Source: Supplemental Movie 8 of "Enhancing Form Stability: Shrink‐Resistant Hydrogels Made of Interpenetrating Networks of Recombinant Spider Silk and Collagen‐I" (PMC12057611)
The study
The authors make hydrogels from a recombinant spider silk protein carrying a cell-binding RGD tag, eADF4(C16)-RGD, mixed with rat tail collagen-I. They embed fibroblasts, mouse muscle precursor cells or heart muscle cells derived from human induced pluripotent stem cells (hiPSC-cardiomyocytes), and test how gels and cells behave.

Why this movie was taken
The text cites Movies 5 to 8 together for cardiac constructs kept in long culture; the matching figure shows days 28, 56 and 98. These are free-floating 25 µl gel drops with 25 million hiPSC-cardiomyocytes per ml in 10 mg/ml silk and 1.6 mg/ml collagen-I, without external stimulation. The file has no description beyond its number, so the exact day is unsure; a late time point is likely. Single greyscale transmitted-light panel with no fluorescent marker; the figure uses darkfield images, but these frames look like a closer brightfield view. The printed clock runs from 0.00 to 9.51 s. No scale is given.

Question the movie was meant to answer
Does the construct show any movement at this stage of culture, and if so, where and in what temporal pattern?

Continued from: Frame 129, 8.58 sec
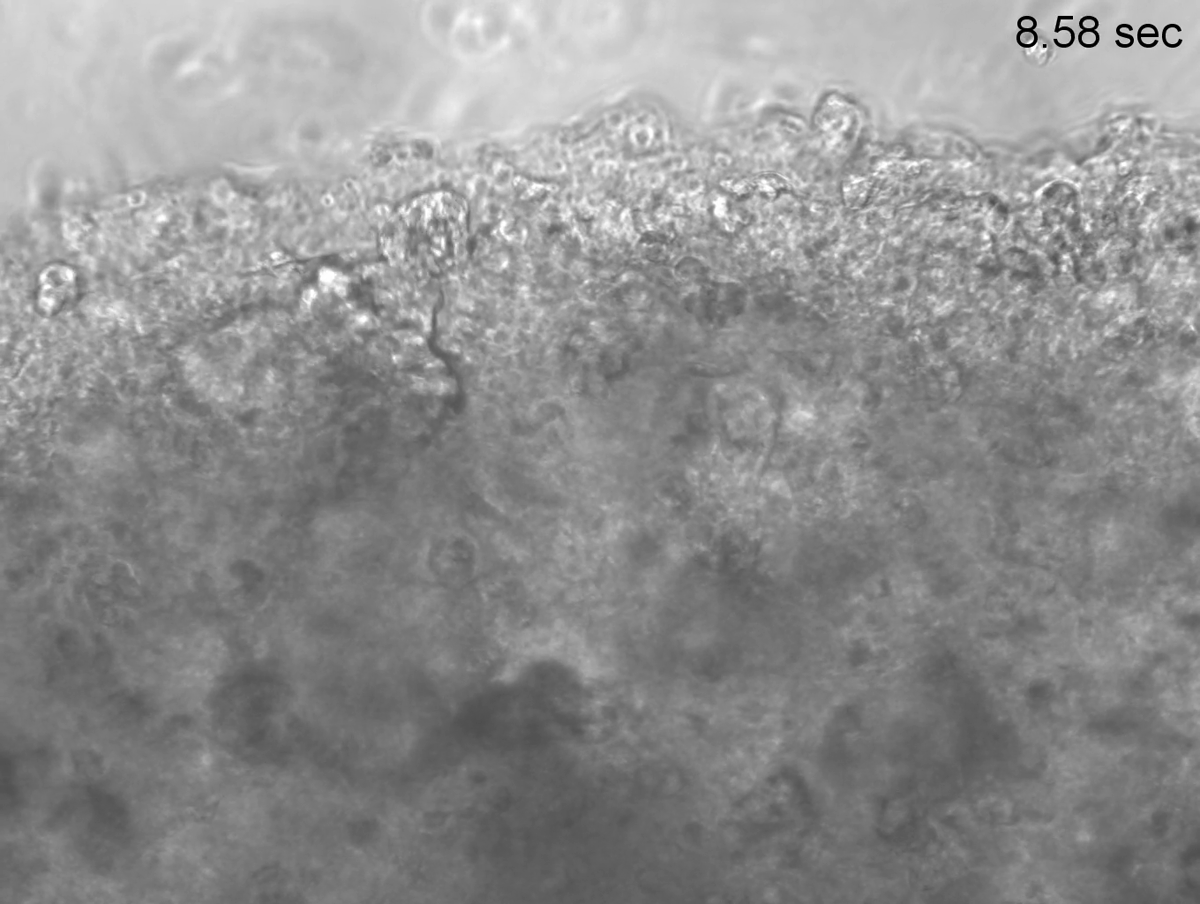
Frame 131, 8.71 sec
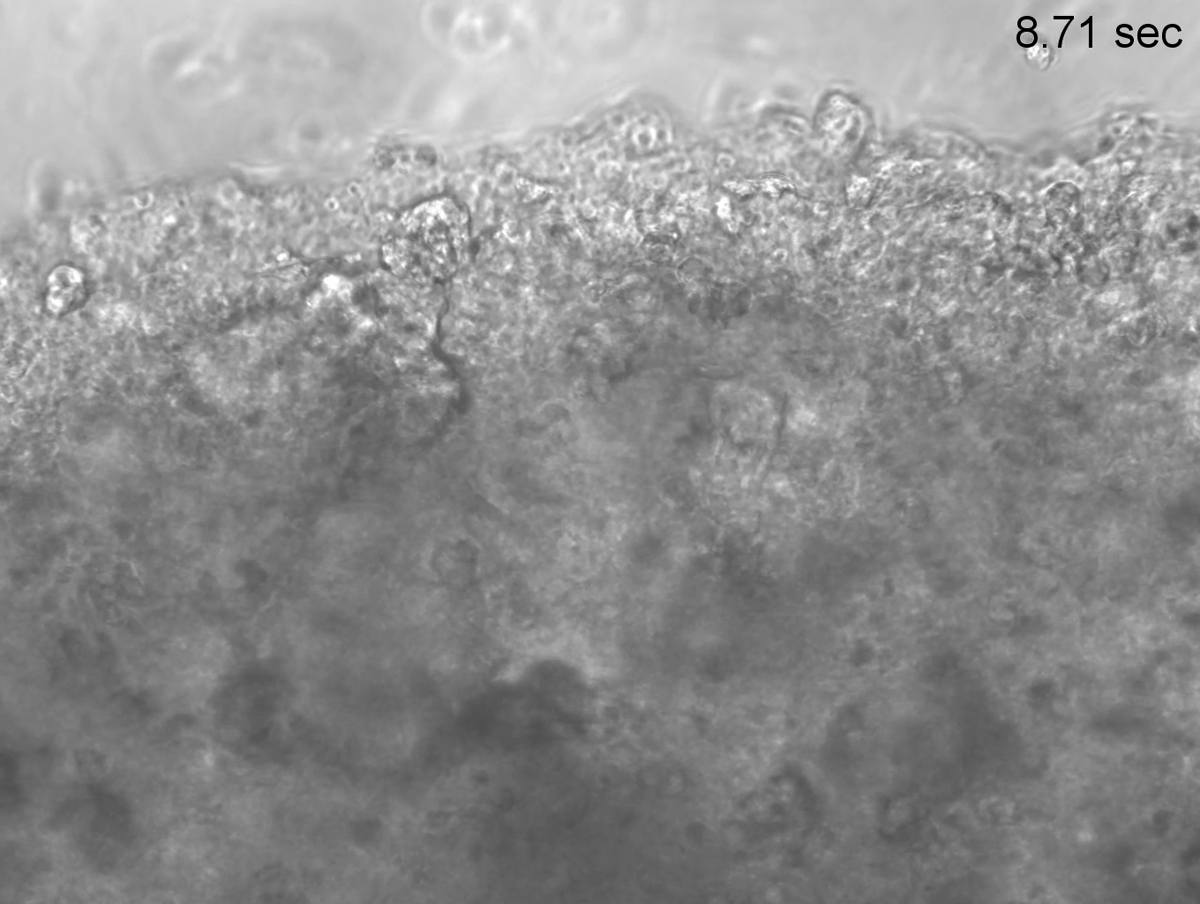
The cardiomyocytes bring the cluster's part of the rim close to the top of the third twitch, while the cells farther along it are still catching up. The cluster and the bright cells beside the fold edge deeper; the cluster's granules, still streaked at 8.64 s, are nearly crisp by 8.71 s, with over nine-tenths of its travel done. The lone rounded cell, at about four-fifths, keeps sliding toward the cluster in similar steps, and nothing recoils. Attached crossbridges near the cluster are probably close to balancing the gel's elastic pull, while viscoelastic delay or later-activated myocytes prolong movement elsewhere.

Shortening at the cluster has taken close to 0.4 s so far, in line with the earlier beats, so contraction speed as well as sequence looks preserved from beat to beat. The far rim, the rounded cell deeper in the gel and the large deep aggregates move in the lone cell's direction by about a quarter to a third of the lone cell's path or a little more. Because these distant sites keep nearly the same spacing, their movement is better explained by the drop shifting as a whole than by a pull that fades with distance.

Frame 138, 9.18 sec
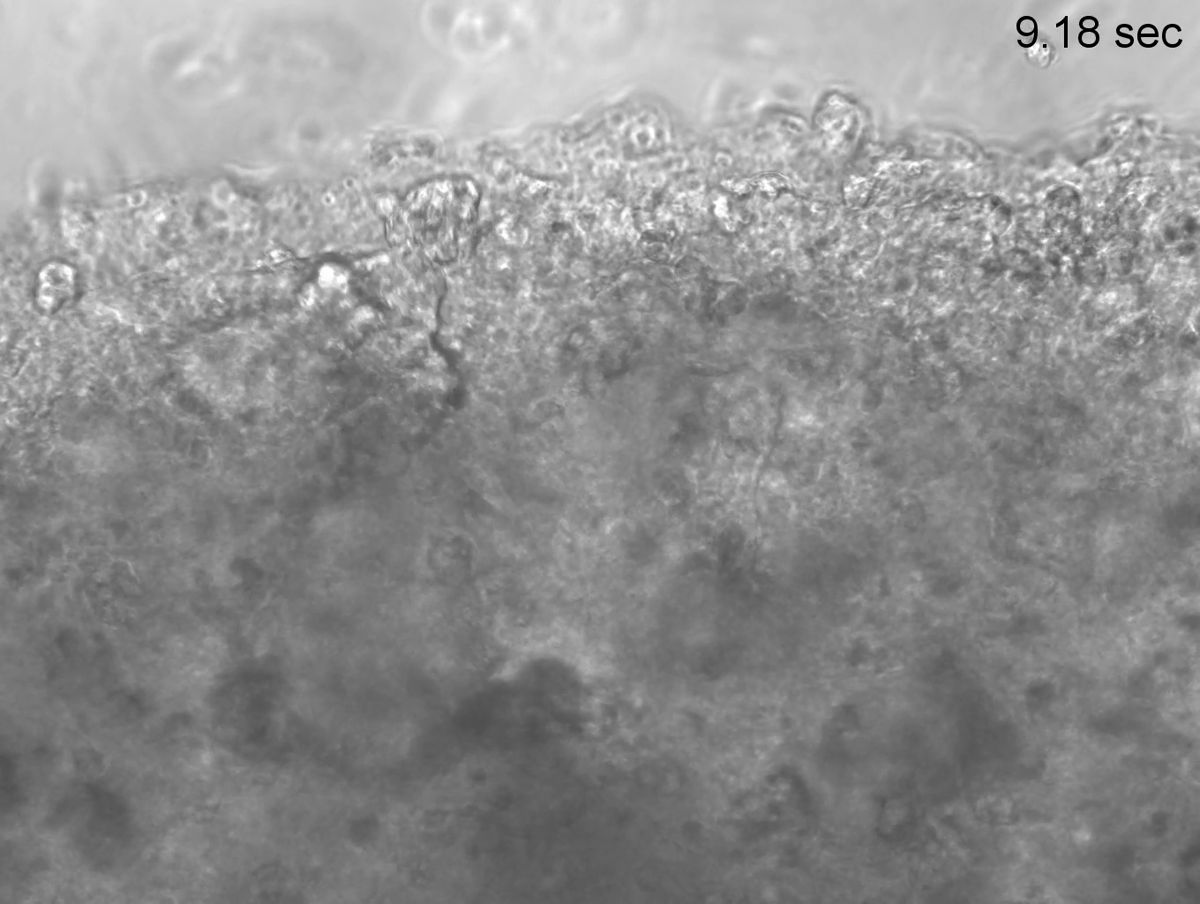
The cardiomyocytes complete the third twitch, pause only briefly at its peak and then let go, so the gel is now well into its recoil. The cluster stays drawn in and crisp around 8.84 s, while the lone rounded cell slides through the last fifth of its path and stops there too. By 8.98 s the cluster smears outward and the lone cell has just turned back; from about 9.04 s it slides steadily away along the rim. By 9.18 s both are a little over halfway home, the strand is arching and the fold below is reappearing, but the cluster is still smeared, so relaxation is unfinished.

Release begins about 0.6 s after onset, as in the earlier beats, which suggests that calcium clearance and crossbridge release are reproducible. The cluster has led the lone cell clearly in all three contractions, by roughly 0.1 s, but in release by no more than about one frame. A delay that is plain in shortening and almost absent in release fits uneven loading of the gel or staggered activation better than a fixed lag in one strand of matrix, though neither is proved. The rounded cell deeper in the gel, the far rim and the large aggregates return in step with the rim.

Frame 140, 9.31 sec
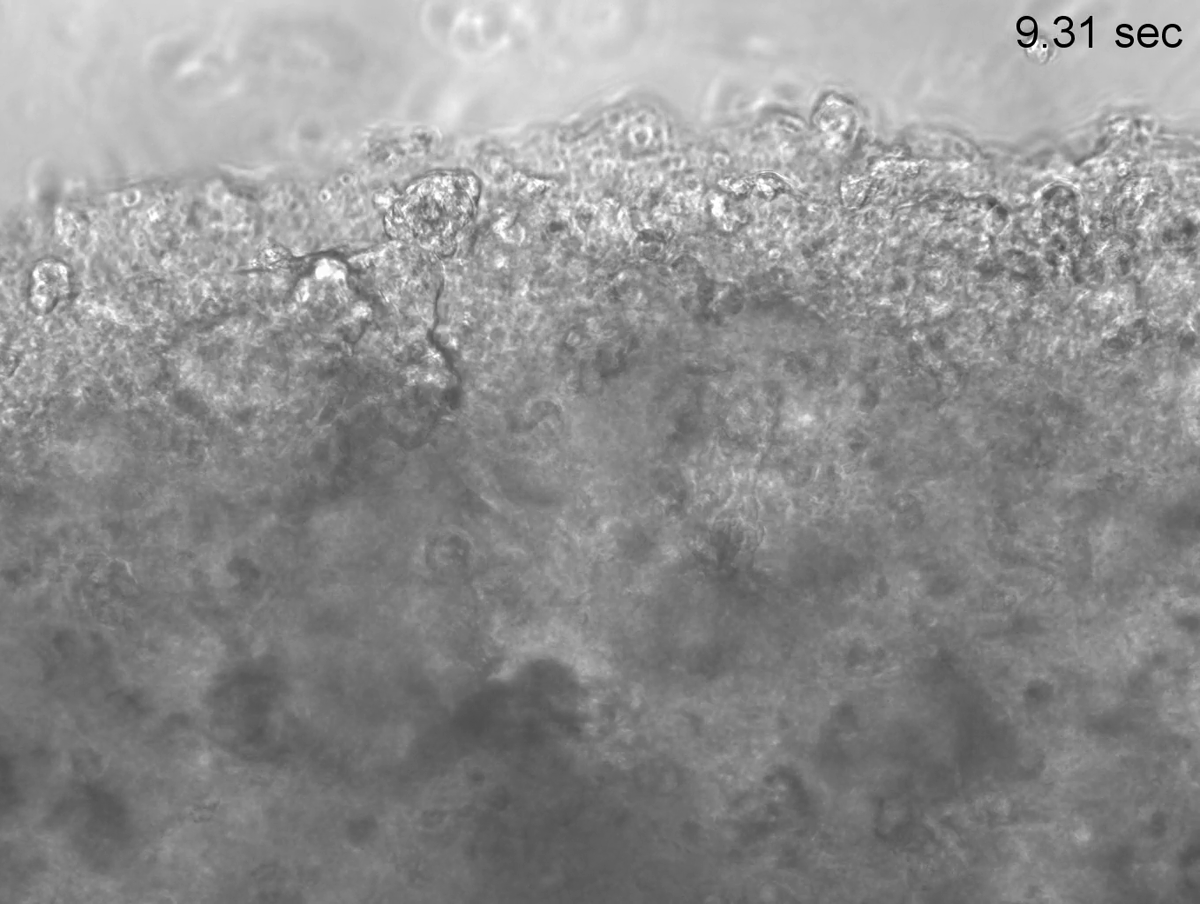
The cardiomyocytes have almost finished relaxing from the third beat, and the silk-collagen gel is completing its fast recoil. The cluster, still streaked at 9.25 s, moves slightly farther outward and shows crisp granules by 9.31 s. The strand is arched again and the fold below stands out. Too few crossbridges probably remain attached to resist the gel's elastic pull.

The lone rounded cell and the small cell at the strand's end are still sliding away along the rim in shrinking steps. Cluster and lone cell each have about a sixth of their displacement left, so the two sites arrive together even though the cluster set off first in shortening. The order seen at the start of each beat is therefore not repeated at its end.

The main recoil takes about 0.3 to 0.4 s and the fast part of the beat about one second, as before, so relaxation shows no sign of slowing across three beats. The far rim, the rounded cell deeper in the gel and the large aggregates give back most of what remained of their shared sideways shift, again in step with the rim.

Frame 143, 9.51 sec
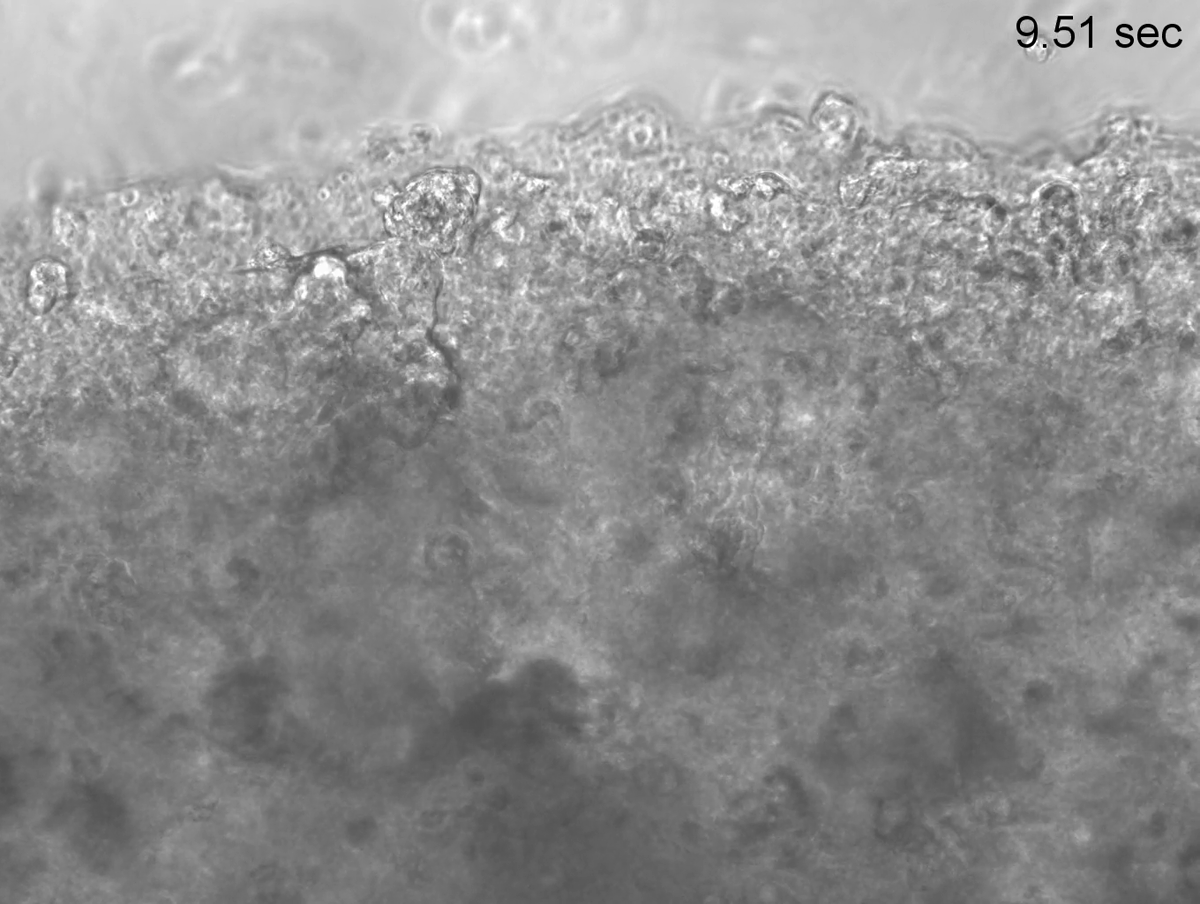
The cardiomyocytes return to diastole, and the silk-collagen gel enters its slow tail for the third time. The cluster and the lone rounded cell each ease back by a small, shrinking amount, the cluster outward and the lone cell along the rim, and the cluster stays crisp. From 9.45 to 9.51 s almost nothing moves, the strand is arched and no new twitch starts. As before, last crossbridge release and viscous matrix recovery both fit.

Unpaced cells here therefore still fire, shorten, relax and pull on their matrix in three alike beats about 3.1 s apart, strongest at the rim around the cluster. The opening of the movie fits this rhythm: the cluster began as far from rest as it is about one second after an onset, and settled at the same pace, so the first second was very probably the tail of a beat that started about one second before recording.

The deep aggregates and far rim move with every beat, nearly as one body and with little local shortening of their own. They may be uncoupled, non-contractile or contracting toward or away from the viewer, and this single field cannot show whether the whole drop beats together. On silk coatings of the same protein, distant rat heart cell clusters beat out of step while adjoining ones matched (PMC7260369); no separate rhythm appears here.

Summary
HiPSC-cardiomyocytes in this silk-collagen drop contract without external pacing and pull their matrix along. In such cells, spontaneous depolarization triggers calcium release and sarcomere shortening, and calcium reuptake then allows relaxation; none of these steps is visible here. The rim fires three resolved beats, starting near 2.1, 5.2 and 8.3 s, or about 20 per minute. In each, the cluster inside the border is drawn deeper over about half a second, turns at a brief rounded peak, starts recoiling about 0.6 s after onset and has made most of its return by about one second. A slow tail of roughly another second follows, probably viscous recovery of the gel. The lone rounded cell farther along the rim lags the cluster by about 0.1 s in shortening, but the two relax almost together. The first second shows only a settling tail, matching a beat that began about one second before the movie. Between beats nothing twitches, apart from one slight swing of the whole drop past rest after the second beat.

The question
The construct moves, and the movie answers this clearly for the field in view. Repeated, reversible contraction is strongest around the cluster and bright cells inside the rim, where the gel shortens locally by about 4 to 7%. The far rim and the deep aggregates also move with every beat, by about a fifth to a quarter of the cluster's travel, but nearly as one body, so they are probably carried sideways with the drop. Compare rest at 1.34, 4.36 and 7.24 s with contraction at 5.70 s and the rising beat at 8.58 s. Timing is answered partly: two intervals of about 3.1 s, and an opening tail that fits a third, suggest a regular rhythm but remain few. No separate rhythm appears. The movie cannot show whether the whole drop beats, which cells generate force, or how far culture age matters, because the day is uncertain. Two companion recordings also beat, one about every 1.7 s and one roughly every 3 s, but their ages are not given with the files either.

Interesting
1. The cluster leads the lone cell in shortening but barely in release, and they move in different directions. The far rim and deep aggregates shift in the lone cell's direction and are delayed by similar amounts, so much of the lag belongs to the sideways shift of the drop. Far-rim cells move away from the cluster, which a pull from the cluster cannot explain. Sliding of the free drop, or a second contracting region outside the view, could. The order is fairly certain, the cause is not. A wider field with calcium imaging and bead tracking, before and after gap-junction block, could separate them.

2. Below the rim, a rounded outline in the gel is clear at 5.70 and 8.58 s but faint and mottled at rest. Tissue there probably moves through the focal plane, so deep motion may include a component toward or away from the viewer. I am moderately confident. Fast volumetric imaging would test it.

3. The strand beside the cluster is arched at rest, straighter at 8.58 s and broken up at 5.70 s. Its two ends come about a fifth closer together in each beat, so in this plane it is not being stretched; it either lies in gel that shortens or shortens itself. A process, matrix fibre or fold would all fit. Collagen second-harmonic imaging, membrane and troponin labels, and laser cutting could tell whether it carries load.

